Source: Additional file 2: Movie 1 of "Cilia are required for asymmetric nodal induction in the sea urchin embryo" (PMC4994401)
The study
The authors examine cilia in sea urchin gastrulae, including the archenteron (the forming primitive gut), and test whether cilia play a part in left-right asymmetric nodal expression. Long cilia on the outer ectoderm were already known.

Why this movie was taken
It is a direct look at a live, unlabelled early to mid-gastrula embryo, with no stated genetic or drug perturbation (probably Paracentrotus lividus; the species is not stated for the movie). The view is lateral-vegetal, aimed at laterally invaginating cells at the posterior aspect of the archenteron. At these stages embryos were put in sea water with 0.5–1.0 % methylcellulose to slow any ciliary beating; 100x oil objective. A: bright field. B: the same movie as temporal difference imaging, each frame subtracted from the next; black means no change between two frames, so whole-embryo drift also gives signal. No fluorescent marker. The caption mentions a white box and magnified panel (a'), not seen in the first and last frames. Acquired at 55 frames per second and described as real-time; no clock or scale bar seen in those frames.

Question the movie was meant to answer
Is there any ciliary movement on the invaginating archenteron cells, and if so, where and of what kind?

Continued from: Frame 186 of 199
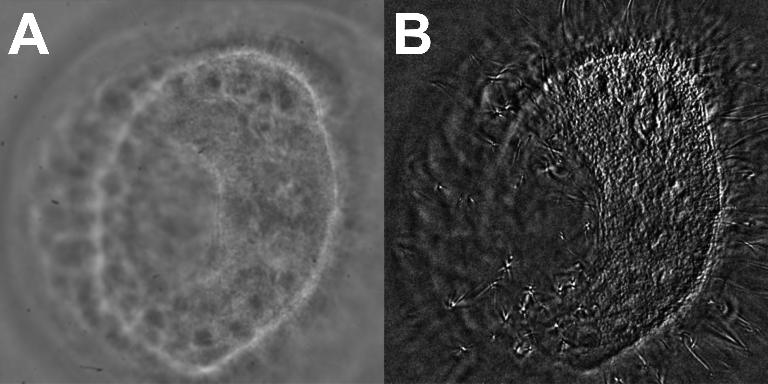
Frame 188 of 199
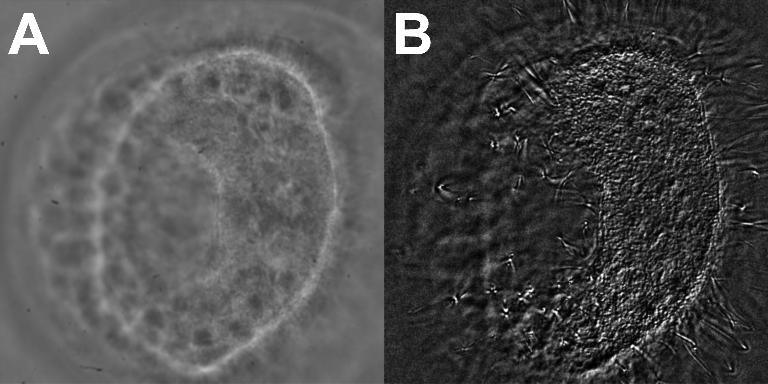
The archenteron cells' cilia keep bending over these 36 ms, and the mid-border cilia that seemed to vanish are still there. Faint, parallel curved lines now run from the gut wall into the cavity, so those shafts had probably tilted out of focus rather than stopped. Beside them, the star with curved arms closes to a compact cross, then opens into a shallow bow with a forked end near the same site, as dynein-driven bending of an anchored cilium would produce. The two neighbours farther along lengthen from points into slanting and curved shafts close to the wall. A sharp hook also appears on an out-of-focus cell across the cavity, and none of these changes match in phase.

The embryo's movement weakens with its grain direction unchanged, then the grain turns roughly at right angles within one exposure, so successive steps of the slow slide point different ways. Uneven pull from ectodermal cilia could do this, with stage vibration a possible addition. The gut wall keeps its form.

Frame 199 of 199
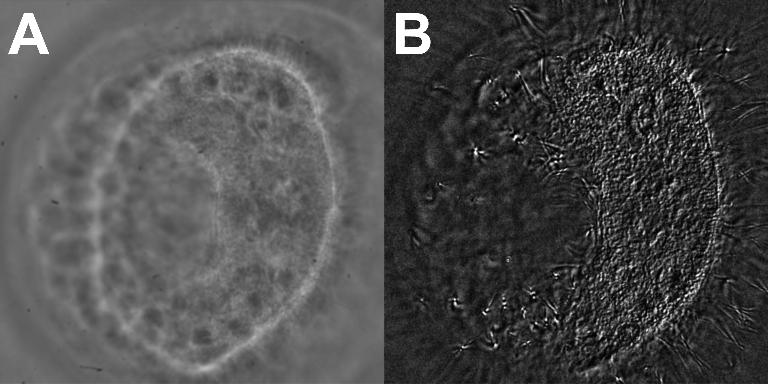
The archenteron cells' cilia beat through this last 0.2 s, and the mid-border group swings from bent to straight. A narrow tent opens within about 40 ms into a broad loop, becomes angular as the embryo almost stops moving, and gives way to a long shaft standing straight out from the gut wall. Several shafts then fan from nearly one place on the wall, good support for anchoring there, before only faint curved lines remain, probably cilia tilted out of focus. The two neighbours farther along separate, shorten and nearly disappear on their own timing.

Over the whole 3.6 s the embryo has slid by about a tenth of its width and turned by about 4°, always in one sense, while the gut wall kept its form, so invagination is negligible on this timescale. These cells' cilia actively bend at fixed sites, with no visible wave or common direction. The cavity star repeated its sweep and slanting reset roughly five times a second; overlap hides the rate at the gut wall. Whether strokes rotate or lie in one plane stays unresolved, and neither fluid flow nor a role in nodal asymmetry is tested here.

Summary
Archenteron cells carry thin cilia on the apical surface that faces the forming gut lumen. In other cilia, dynein slides the axonemal microtubules to produce bending, and that is the likely motor here. Throughout about 3.6 s, filaments along the inner gut border changed angle and shape within about 20–40 ms while staying near the same sites, despite methylcellulose. One cilium in the cavity repeated a stroke: its bright crossing point swept gradually one way, then reset as a long slanting shaft, typically every 0.2 s (range about 0.15–0.3 s), or roughly five beats a second. The mid-border group formed arches at about 1.0, 1.8, 2.3 and 2.6 s. It increasingly looked like two or more overlapping cilia, so these recurrences do not give a beat period. Two members bent in separate territories by 3.2 s, and several shafts fanned from nearly one place on the gut wall near the end. Neighbours showed no common direction or wave. Ectodermal cilia also beat throughout. The whole embryo slid steadily, if unevenly, by about a tenth of its width and turned by about 4° in one sense, moving as a rigid body. The gut wall kept its form.

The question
Yes, cilia move on the invaginating archenteron cells. The movie answers this clearly, and answers where and what kind partly. Frame 27 is best for presence because the tissue is nearly still while the filaments remain sharp; frames 139 and 164 support it. Anchored bending is clearest along the inner gut border in frames 57, 178 and 199 and shortly before frame 133. Stars on neighbouring out-of-focus cells suggest more beating cilia, but some of those cells could lie outside the archenteron. The motion is active, repetitive and apparently uncoordinated. A slow sweep followed by a quick reset fits either a tilted rotation or alternating power and recovery strokes, and this movie does not separate them; the caption of the same study's Movie 2 describes rotating monocilia inside the archenteron of mid to late gastrulae. Neighbouring frames often share part of their picture, so details shorter than about 40 ms are uncertain. Fluid flow and any role in left-right asymmetry are untested.

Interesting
1. Neighbouring archenteron cilia change shape out of step (frames 101, 119 and 186), and rates differ: the cavity cilium beats about five times a second, while a cilium on an out-of-focus cell beyond the cavity, possibly ectodermal, beats about 6.5 times. They might mix fluid or sense it rather than drive directed flow, although unsynchronised cilia with a shared tilt can still pump. In another sea urchin, ectodermal beat directions are random soon after hatching and align later, at about 10 beats a second (PMC5589754), so the lack of order here could also reflect immaturity. I am moderately sure of the asynchrony and unsure of its meaning. Faster imaging without methylcellulose, with beads in the lumen, would test it.

2. Ciliary stars occur on cells at both ends of the cavity and are sparse across its middle (frames 116, 164 and 199). Motile cilia may not be confined to one patch of gut wall, but focal depth could create the gap. Confidence is low to moderate. Focal series, with acetylated tubulin and territory markers in fixed embryos, would map them.

3. The embryo slides and turns in one direction at a nearly constant average rate, in uneven steps. Stage vibration cannot give steady turning, so ectodermal cilia probably push unevenly even under viscous load, although flow in the medium could contribute. Confidence is moderate for the movement and low for its cause. Comparing deciliated embryos and fixed reference beads in the same preparation would separate these causes.

